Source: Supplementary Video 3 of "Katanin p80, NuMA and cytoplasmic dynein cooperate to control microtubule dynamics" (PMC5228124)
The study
The authors ask how p80, the regulatory subunit of the microtubule-severing enzyme katanin, acts on microtubules and on the motor cytoplasmic dynein, and compare normal p80 with mutant forms found in patients with microlissencephaly.

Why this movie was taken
It is one of a set of cell-free gliding assays. Dynein purified from pig brain is stuck to the glass floor of a flow chamber, and taxol-stabilised microtubules labelled with TMR (white) lie over it in 1 mM ATP at 37 °C. Here recombinant p80 lacking its first 56 amino acids (Δ1-56 aa, 0.4 µM), a patient form, was added after gliding had been checked; whether the addition itself is filmed is not stated. Other movies in the set show dynein alone, full-length p80 or other patient mutants. Single panel, conventional fluorescence, 100x objective; dynein and p80 are not labelled. Scale bar 10 µm. Frame interval not given, no clock. Identified by its number; the frames carry no label.

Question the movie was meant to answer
How do microtubules behave on a dynein-coated surface in the presence of p80 Δ1-56 aa?

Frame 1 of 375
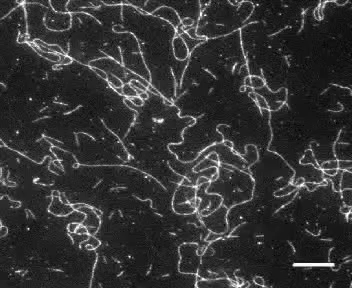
Dynein motors fixed to the glass are the engine of this cell-free system, and taxol-stabilised, TMR-labelled microtubules are their only visible cargo. Using ATP, dynein steps toward a microtubule's minus end; because the motor is anchored, the filament should slide over the glass with its plus end leading. Taxol suppresses growth and shrinkage, so later changes in position or shape should mainly reflect motor force, sticking, drift or breakage. The test is whether p80 lacking its first 56 residues leaves this gliding intact or slows or stops it, for example by affecting dynein itself or its grip on the microtubule. Without katanin's catalytic p60 subunit, p80 is not expected to sever filaments.

The microtubules lie in focus near the surface, as short pieces scattered among long filaments, many of them bent into loops, tight zigzags and tangles where several overlap. Microtubules are stiff, typically staying nearly straight over these distances, so such curves suggest that dynein has been pushing filaments against pinned points or one another, probably during the gliding checked before p80 was added. Flow or adsorption could also have bent them, and crossing or bundling by p80 cannot be separated here. One frame cannot show whether they still move.

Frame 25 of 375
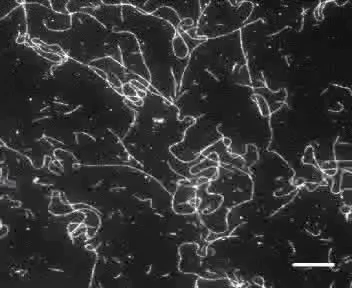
Dynein is still driving microtubules, so gliding is under way in at least part of the field. One long filament slid about 3 µm along its own axis, both ends advancing by a similar amount, which is transport rather than growth. Others extended their visible tips by roughly 1–2 µm in different directions while fixed spots stayed put, so drift or flow of the whole sample cannot explain it.

Several curved filaments moved like snakes through their own track. In one, the end loop gradually opened as its tail was apparently drawn through, and a coil in another tangle has unwound. This supports the earlier idea that motor force against pinned points shapes these curves. Many short pieces and tight bends barely moved, probably because they are stuck or held by inactive motors.

If p80 Δ1-56 is already present, it has not abolished dynein-driven gliding. Whether it slows gliding cannot be judged without a frame interval or the dynein-alone control.

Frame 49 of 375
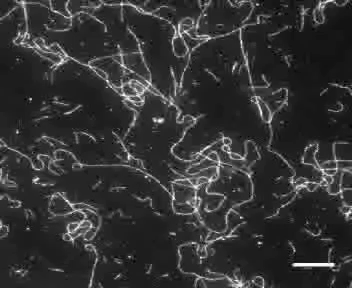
Dynein is still pulling microtubules along their own lengths, and gliding now visibly reshapes the tangles. In the central tangle, one filament's hooked end was drawn in to its kink while the bend beyond the kink swelled into a taller loop. That is how a filament behaves when its rear keeps being propelled but its path ahead is held: surplus length piles up as a loop. Elsewhere a bent filament lost its hooked end and straightened, its tip withdrawing roughly 3–4 µm along the track. A neighbouring filament now reaches farther as a straight segment, either by gliding or by springing free of a bend.

Many long stretches and short pieces kept their positions, so motion remains patchy. The moving ends change gradually: the hook shortened and the loop beside it rose over about twenty frames, and the compression refresh at the end shifted almost nothing. This is steady motor-driven sliding rather than a burst of activity. New gaps in some loops are ambiguous: a passing tail would leave them as readily as breakage. Nothing here shows p80 Δ1-56 stopping dynein, if it is present.

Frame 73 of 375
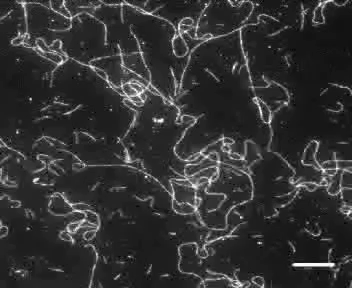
Dynein is still sliding microtubules along their own tracks, and the curved ones are now partly straightening as well as buckling. One filament's leading tip advanced about 3 µm beyond its bend, and another extended a similar distance past its hook, while fixed specks and many neighbours stayed in place. Elsewhere a folded end opened into a smooth arc, probably because a held tip came free and the filament's stiffness unbent it while motors kept feeding it forward. Conversely, a broad loop became narrower and taller, consistent with continued push against a pinned point. One long filament lost its hooked end beside a tangle; sliding or breakage could explain this.

In the left-hand group, an S-shaped bend tightened gradually into a small closed loop, as sustained pushing would do. The near side of that loop then disappeared in one frame, leaving only a blur, so that stretch may have lifted off the glass or broken. This is an exception: most filaments moved gradually through the interval and did not shift at the compression refresh. If p80 Δ1-56 is present, it still leaves force-generating dynein and substantial gliding; partial slowing remains possible.

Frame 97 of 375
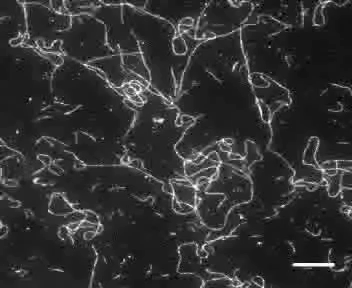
Dynein keeps propelling microtubules, and where a moving filament meets an obstacle it now curls up. Beside the long steep filament, a gliding microtubule's free end bent round into a small loop where it met that filament, and below the coiled tangle another end wound into a tight curl. Both shapes grew over several frames, as expected if motors keep pushing while the front is held at a crossing or sticky spot. A long arc farther along also developed a sharp kink near the large tangle, probably by buckling.

Other paths are freer: one tip advanced roughly 2–3 µm past its bend, and another filament reached a similar distance farther before bending back. Elsewhere, trailing ends withdrew by about 2 µm.

These changes build up through the interval, and the compression refresh mainly sharpens them, so propulsion looks continuous. Many short pieces remain stuck. If p80 Δ1-56 is present, dynein still generates sustained force; whether it is slower than dynein alone remains unknown.

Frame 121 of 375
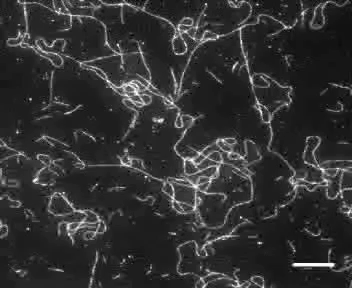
Dynein is still carrying whole microtubules over the glass, with no obvious loss of pace: free ends again moved roughly 2–3 µm, as in earlier intervals of equal frame count. The clearest case lies below the looped group near the edge, where one microtubule's rear pulled clear of a loop while its front advanced about as far. Such matched displacement means transport rather than a change in length. Nearby filaments head different ways, as expected when each filament's own polarity sets its direction on randomly placed motors.

Held filaments keep deforming. The central coil pushed out a new side loop, and the arc beside the long steep filament became more crooked, probably as motors fed length against pinned points. The hooked end below the large tangle shortened, consistent with its tail being drawn along the track.

The movement is spread through the interval: the filament leaving by the lower edge drew in its tail by about 2 µm at an even pace, roughly 0.1 µm per frame. If p80 Δ1-56 is present, it has caused no visible progressive arrest.

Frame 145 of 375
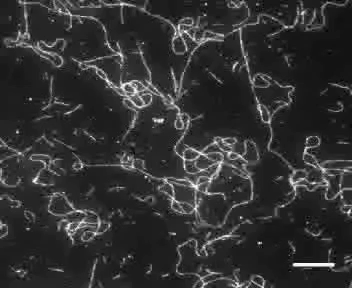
Dynein keeps feeding microtubule length into points where it cannot move on, and held filaments are bending into rounder loops. Below the narrow junction near the centre, a sharp kink swelled smoothly over several frames into a rounded arch, as sustained motor pushing would produce. The tall hairpin loop near the field edge pinched across itself into a figure-eight. Uneven pushing on its two arms could do this, or twist: pig-brain dynein is known to rotate the microtubules it glides (PMC4569553), although rotation cannot be seen here.

The long horizontal filament shows transport instead. The small ring at its far end has been there since the start, and the diagonal strand leading into it shortened by about 2 µm, so a tail is probably being drawn through this ring in its own track rather than a free end being curled.

Other trailing ends withdrew about 2–3 µm, while one tip near the upper looped cluster advanced 1–2 µm. A link between the left-hand loops and the central coil opened; a departing tail is more likely than severing, though breakage is possible. Short stuck pieces stayed put. If p80 Δ1-56 is present, dynein still moves and deforms microtubules, with no sign of progressive arrest.

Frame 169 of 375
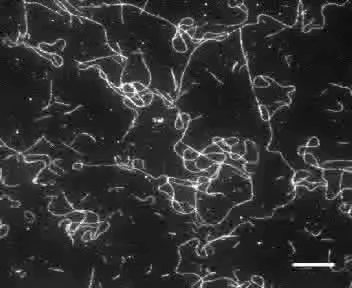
Dynein continues to move microtubules while reworking the held ones, so transport and buckling still coexist. On the left, a hooked filament pushed about 3 µm farther until it met a neighbouring crossing. Trailing ends withdrew about 2 µm above the central coil and near the lower edge.

On the long horizontal filament, the diagonal strand has now gone and only the small ring remains at the rear end, as expected if the tail has been drawn up to the ring while the whole filament slides along its track. In the figure-eight near the field edge, one arm bulged outward over several frames, consistent with length still being fed in.

The lower-left loop opened at its top; a departing tail or breakage would both explain this. An isolated arc that had just lost one limb regained it within about five frames early in the interval. That is faster than gliding here, and taxol makes growth unlikely, so the limb had probably lifted off the glass and settled back. If p80 Δ1-56 is present, dynein still shows no progressive arrest.

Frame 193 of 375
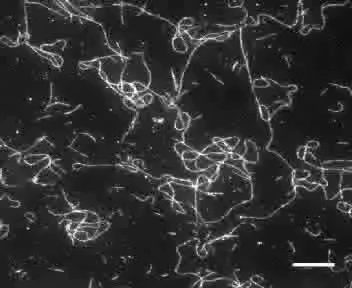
Dynein is still transporting microtubules, and in the lower-left cluster it is winding one or more of them into a coil. The open hooks inside this cluster swelled early in the interval into broad, nested arcs, while the upturned end on its outer side withdrew by about 3–4 µm. Motors drawing in a tail while the front is confined would explain both, and this favours a departing tail over breakage for the gap noted there last time.

Gliding also relieves strain. Below the large tangle, another loop opened as its lower strand withdrew, and the long filament beyond it relaxed from a crooked path into a smooth arc, probably by stiffness once held points let go. Near the upper looped cluster, a short microtubule shifted by about 2–3 µm, front and rear together, separating from a kinked neighbour, which is clear transport.

Displacements remain as large as in earlier intervals, so if p80 Δ1-56 is present, it has not progressively stalled dynein.

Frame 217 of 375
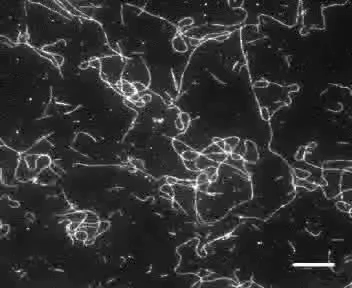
Dynein keeps pushing microtubules through the crowded field, so held filaments buckle while freer ends slide on. The strand between the central looped junction and the large tangle bowed outward over several frames, consistent with motors feeding in length between held points. In the lower-left coil, an inner turn tightened into a small ring while an outer tail withdrew by about 2 µm, which supports winding.

Freer ends travel steadily. Along the top, a filament's tail drew in by about 3 µm at an even pace, with brighter spots along its length moving at the same rate, so this is transport of a whole filament. A tip now projects about 3 µm beyond the hairpin at upper left. The ring on the long horizontal filament opened as its tail was drawn round the turn, leaving a short hooked end.

At the left edge, a broad arch appeared within about three frames, midway through the interval, where there had been only blur. That is too fast for gliding; an out-of-focus strand probably settled onto the glass. The smooth arc below the large tangle has regained a kink, so its relaxation was temporary. If p80 Δ1-56 is present, sustained dynein force and gliding still persist.

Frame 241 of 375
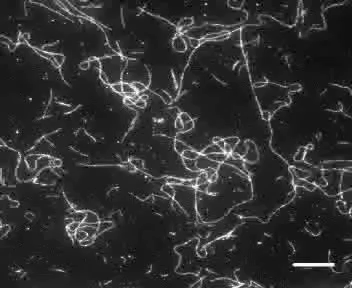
Dynein is still hauling microtubules along their tracks. The clearest case is at the top, where a filament's trailing end drew in by another 3 µm or so toward the looped cluster, at the same steady pace as before. A second tail, arching above the central coil, withdrew by 2–3 µm while the coil below flattened and repacked. The tip beyond the upper-left hairpin advanced another 2–3 µm, so it was not merely springing free. The long horizontal filament lost its hook and now trails a straight end.

Held filaments keep remodelling. The narrow double loop above the large tangle rounded into a wider ring, while a free end just below it slid outward. On the outer side of the left-hand cluster, an end curled into a small ring over about ten frames. The isolated arc lost one limb midway through the interval. Because the same limb had vanished and returned earlier, lifting off the glass is likelier than breakage.

If p80 Δ1-56 is present, it still allows transport of ordinary extent for this movie; a constant partial slowing would go unnoticed.

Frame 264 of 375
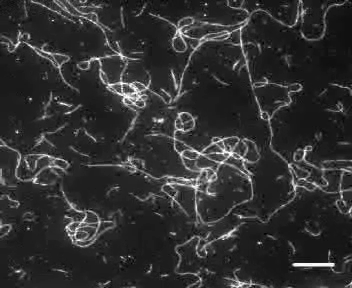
Dynein is still carrying microtubules at the extent seen before. Near the left-hand looped cluster, one short microtubule shifted about 2 µm along its axis, front and rear together, so its length was kept and this is transport. The tip beyond the upper-left hairpin advanced steadily by another 2–3 µm, and the tail entering the upper looped cluster drew in by a similar amount. Both continue their earlier directions, as expected when each filament's polarity fixes its course.

Held filaments keep absorbing length. The double loop above the large tangle rounded further, and the hooked end in the left-hand cluster pushed outward by about 2 µm. The central coil changed little beyond a shortening tail.

Elsewhere strain was suddenly released. At upper right, one angular strand became a smooth curve at about frames 253–257, and another swung into a deep curve at about 259–262. Moving sideways by several micrometres in so few frames is far faster than gliding, so held points probably let go and the filaments' stiffness unbent them. If p80 Δ1-56 is present, dynein transport still shows no progressive arrest.

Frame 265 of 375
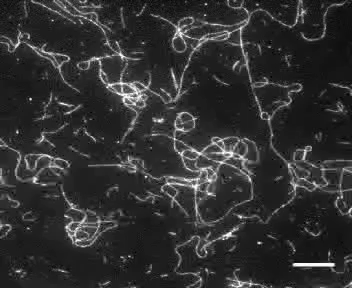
Dynein shows no resolvable transport across this single frame. The free end of the long horizontal microtubule, the ring above the large tangle and the tail below the central coil all kept their places. Gliding over earlier intervals covered only a few micrometres in about 24 frames, so one frame should bring roughly 0.1 µm, too little to see; the stillness is therefore not a stall and says nothing new about p80 Δ1-56.

The abrupt change is mostly the compression refresh: the loop on the right flank of the large tangle turned square-cornered at once, which motor force on stiff filaments would not do.

The smooth curves at upper right kept their shapes through the refresh, which supports reading them as real elastic releases. The free end of the deep curve now stands slightly clear of a short piece that it had seemed to touch. Nothing here is evidence of breakage or severing.

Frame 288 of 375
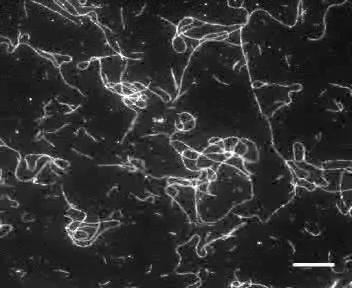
Dynein is still drawing microtubules along their tracks at about the usual extent. The free end of the long horizontal filament withdrew about 2 µm into its knot, spread through the interval at roughly 0.1 µm per frame, which supports reading the last single-frame stillness as too brief rather than a stall. The tail above the central coil also drew in by 2–3 µm as the coil repacked, and the tip beyond the upper-left hairpin advanced nearly 2 µm.

At upper right, the recently released deep curve drew in its free end by 2–3 µm at an even pace, so it glides again once freed. Beside the steep filament, a boxy loop rounded into a tall hairpin, so its corners were probably compression, though motors may also have fed it. The small ring on that filament shrank slowly and vanished between frames 286 and 288, probably as a strand pulled through it. The upper filament's end now lies apart from the stretch below. If p80 Δ1-56 is present, transport still shows no progressive arrest.

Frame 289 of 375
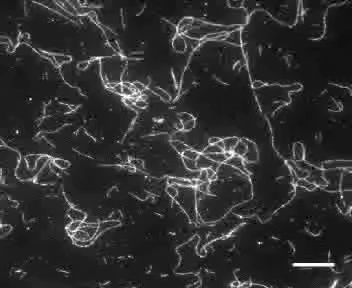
Dynein moved no microtubule by a resolvable amount across this single frame. The free end of the long horizontal filament, the tail below the central coil and the tip beyond the upper-left hairpin all held their places. At the roughly 0.1 µm per frame estimated earlier, this is expected even with motors fully active, so it is neither a stall nor evidence about p80 Δ1-56.

What did change is the drawing of the filaments at the periodic compression refresh. The ring above the large tangle lost part of its near side, the knot on the horizontal filament turned square-cornered, and the innermost turn of the lower-left coil became less distinct, all at once. Stiff filaments pushed slowly by dynein could not reshape together this fast, so the ring's new gap should not be read as breakage or severing. The tall hairpin beside the steep filament kept its shape through the refresh, which makes its rounded form more credible.

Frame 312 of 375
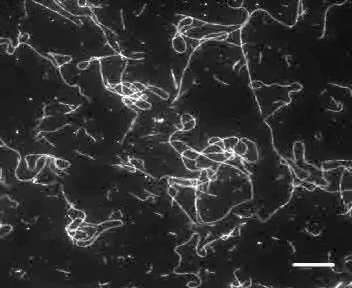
Dynein is still moving microtubules at the usual pace or slightly above it. The free end of the long horizontal filament drew gradually into its knot by about 4 µm, and the filament with a hooked end at upper right lost most of its hook as that end withdrew by 2–3 µm. The tip beyond the upper-left hairpin advanced another 1–2 µm.

Beside the steep filament, the kinked branch and the stretch below the gap came together midway through the interval and now run into each other through a sharp V, next to the end of the upper filament. They are probably one filament, folded where the small ring had been and still held at the fold, so the long steep line consists of at least two filaments. In the lower-left coil, an arc crossing the base of the finger-like hairpin was drawn back into the coil while the hairpin kept its form, as continued winding would do.

The ring above the large tangle is again continuous with its stalk, confirming that its earlier gap was not severing. If p80 Δ1-56 is present, it still has not progressively arrested dynein; comparison with dynein alone is needed to detect constant slowing.

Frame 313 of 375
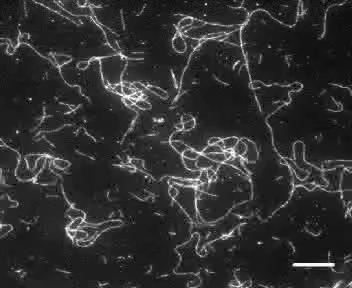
Dynein moved no microtubule by a resolvable amount across this single frame, as expected at roughly 0.1 µm per frame. The hairpin beside the steep filament, the lower-left coil and the short free end inside the large tangle's lower loop all kept their places, so this is neither a stall nor evidence about p80 Δ1-56.

The filaments were mainly redrawn by the compression refresh. The outer loop on the tangle's flank became square-cornered and patchy, and the hooked end of the steep filament's lower stretch faded into fragments, neither of which should be read as breakage or severing.

The gap below the upper part of the steep filament is clearer, and the lower stretch runs directly into the kinked branch. This supports two separate filaments there: the upper one, and a folded one made of the branch and the lower stretch.

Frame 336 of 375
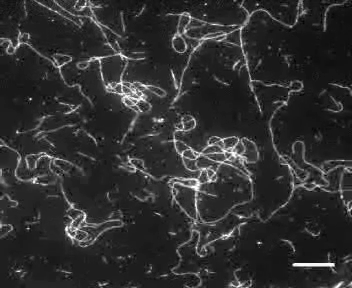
Dynein is still sliding microtubules at the usual extent, while one held filament visibly sprang free. Beside the steep filament, the kinked branch lost its sharp bend midway through the interval and swung into a smooth arc continuous with the lower stretch, leaving the upper filament's free end alone. This confirms two filaments there. The kink probably straightened through stiffness once its contact let go, well before the refresh.

Transport continues elsewhere. The long horizontal filament's end drew another 2 µm into its knot, the end at upper right withdrew about as far, and the tip beyond the upper-left hairpin advanced over 1 µm. A tip near the left-hand looped cluster reached several micrometres outward.

That cluster's closed loop opened into a trailing strand, probably the same filament letting go of its loop, and the small loop on the steep filament shortened and vanished, consistent with a tail being drawn away. If p80 Δ1-56 is present, gliding still shows no progressive arrest.

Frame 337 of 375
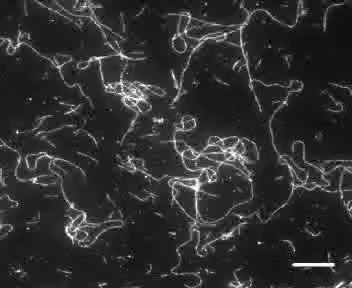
Dynein moved no microtubule by a resolvable amount across this single frame, which at roughly 0.1 µm per frame is expected even with active motors. The tip beyond the upper-left hairpin, the tail below the central coil and the finger-like hairpin of the lower-left coil all stayed in place, so this is neither a stall nor evidence about p80 Δ1-56.

The compression refresh explains the simultaneous changes: the knot on the long horizontal filament blurred and turned angular, and so did the ring at the end of the side branch from the steep filament. Neither is buckling or severing. The filament that sprang free beside the steep one kept its smooth arc, and the upper filament's free end stayed separate, so that release looks real. The outward-reaching tip by the left-hand cluster is now sharper and in the same place, which also supports its advance. A short piece above the lower-left hairpin looks longer, probably through redrawing of earlier sliding, since taxol makes growth unlikely.

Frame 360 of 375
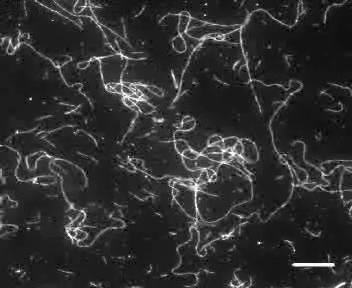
Dynein is still sliding microtubules at the usual extent, and free tips that meet little resistance steer round curves instead of buckling. The outward-reaching tip at the left-hand cluster advanced steadily by about 3 µm and hooked downward, confirming that it moves under its own motors. At the top, two filaments running down toward the central coil each reached 2–3 µm farther, while a tip left of the upper looped cluster extended about 2 µm and bent.

The lower-left hairpin lost most of its upper arm within about four frames (353–357), starting at the coil side, while a faint blurred streak appeared farther out. That is far too fast for a gliding tail, so the arm probably came off the glass and bowed outward; breakage cannot be excluded.

Beside the steep filament, the side-branch ring opened gradually into a loop continuous with the lower arc, and one limb of the tall hairpin shortened steadily, as a tail drawn round its turn would. At upper left, a small closed loop opened as two of its sides faded. If p80 Δ1-56 is present, dynein still shows no progressive arrest.

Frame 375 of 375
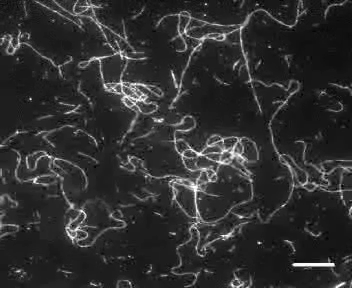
Dynein is still sliding microtubules as the movie ends, and one coiled end has found a way out. The ring above the large tangle opened into a hook as its end pushed gradually outward by 2–3 µm, past its own stalk, so motors can free a trapped filament as well as coil it. The outer tip of the upper looped cluster curved about 2 µm farther, while one of its loops lost a limb.

Parts of filaments also leave the surface or break. At upper left, a long strand lost several micrometres of its middle within about four frames (370–374) while both neighbouring stretches stayed put. A gliding tail would need tens of frames, so this stretch either lifted out of focus or broke. Breakage would not require severing: in kinesin assays, buckled microtubules break under motor force alone (PMC13159159). The lower-left hairpin's upper arm is visible as a faint, broad arc bowing outward to the coil, which shows that it was displaced, and probably partly off the glass, rather than severed.

If p80 Δ1-56 was present throughout, dynein kept gliding and bending microtubules without progressive arrest. Only timed speeds beside dynein alone and full-length p80 could show a constant slowing or a lost inhibitory effect.

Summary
Dynein fixed to the glass uses ATP to walk toward microtubule minus ends, so each filament should slide plus end first (polarity is not marked). Taxol suppresses growth and shrinkage, so changes mostly reflect transport, elastic bending, release or detachment. No clock is given, so times are frame numbers.

Many filaments were already bent in frame 1, and gliding was evident by frame 25. Free ends moved steadily, about 0.08–0.13 µm per frame (2–3 µm per 24 frames), in different directions until frame 375, while many short pieces stayed put. Where filaments were held, continued propulsion buckled them into loops (frames 49–145) and wound the lower-left coil (169–217). Some strained filaments sprang free within a few frames: two strands at upper right (253–262) and a kinked branch (318–326). A ring above the large tangle opened by 375. Single-frame comparisons showed almost only compression redrawing. Gaps that widened slowly were departing tails; stretches that vanished within a few frames (353–357, 370–374) had lifted off or broken. Severing was never demonstrated.

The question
Answered in part: microtubules keep gliding and buckling on dynein with p80 Δ1-56, if it was present throughout, and the movement does not decline. In every 24 frames about 3–4% of filament length was vacated, early and late alike. In the companion full-length p80 movie filaments stay in place for all 375 frames (about 0.5%), so the truncated form lacks that strong block; this fits the authors' caption that gliding was not affected. Dynein alone vacated about 8%, with tracked filaments at roughly 0.11–0.19 µm per frame. A constant partial slowing therefore cannot be excluded: frame intervals are not stated, each movie is one field, this field has many stuck pieces, and the p80 G33W movie vacated even more (about 15%). Timed speeds and moving fractions over many fields are needed.

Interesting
1. Held filaments coil, and some later escape (frames 169–217, 253–262, 318–326, 360–375). Local pinning, perhaps by inactive motors, may compete with active dynein. The shape changes are well supported; the cause is a guess. Varying dynein density or removing inactive motors should change coiling.

2. Many short pieces barely move while long filaments glide. Long filaments may reach enough active motors to overcome sticking, or the short pieces may be damaged or stuck. I am fairly sure of the pattern, not of the reason. Mobility could be scored against length at several motor densities, with and without p80.

3. Some stretches vanish or reappear within a few frames (73, 206–209, 353–361, 370–374), far faster than gliding. At least two seem to lift off the glass and settle back; motor-driven breakage is possible for others (kinesin-buckled microtubules break, PMC13159159). Lifting is likely, breakage uncertain. Imaging at two focal depths, with a no-p80 control, would separate them.

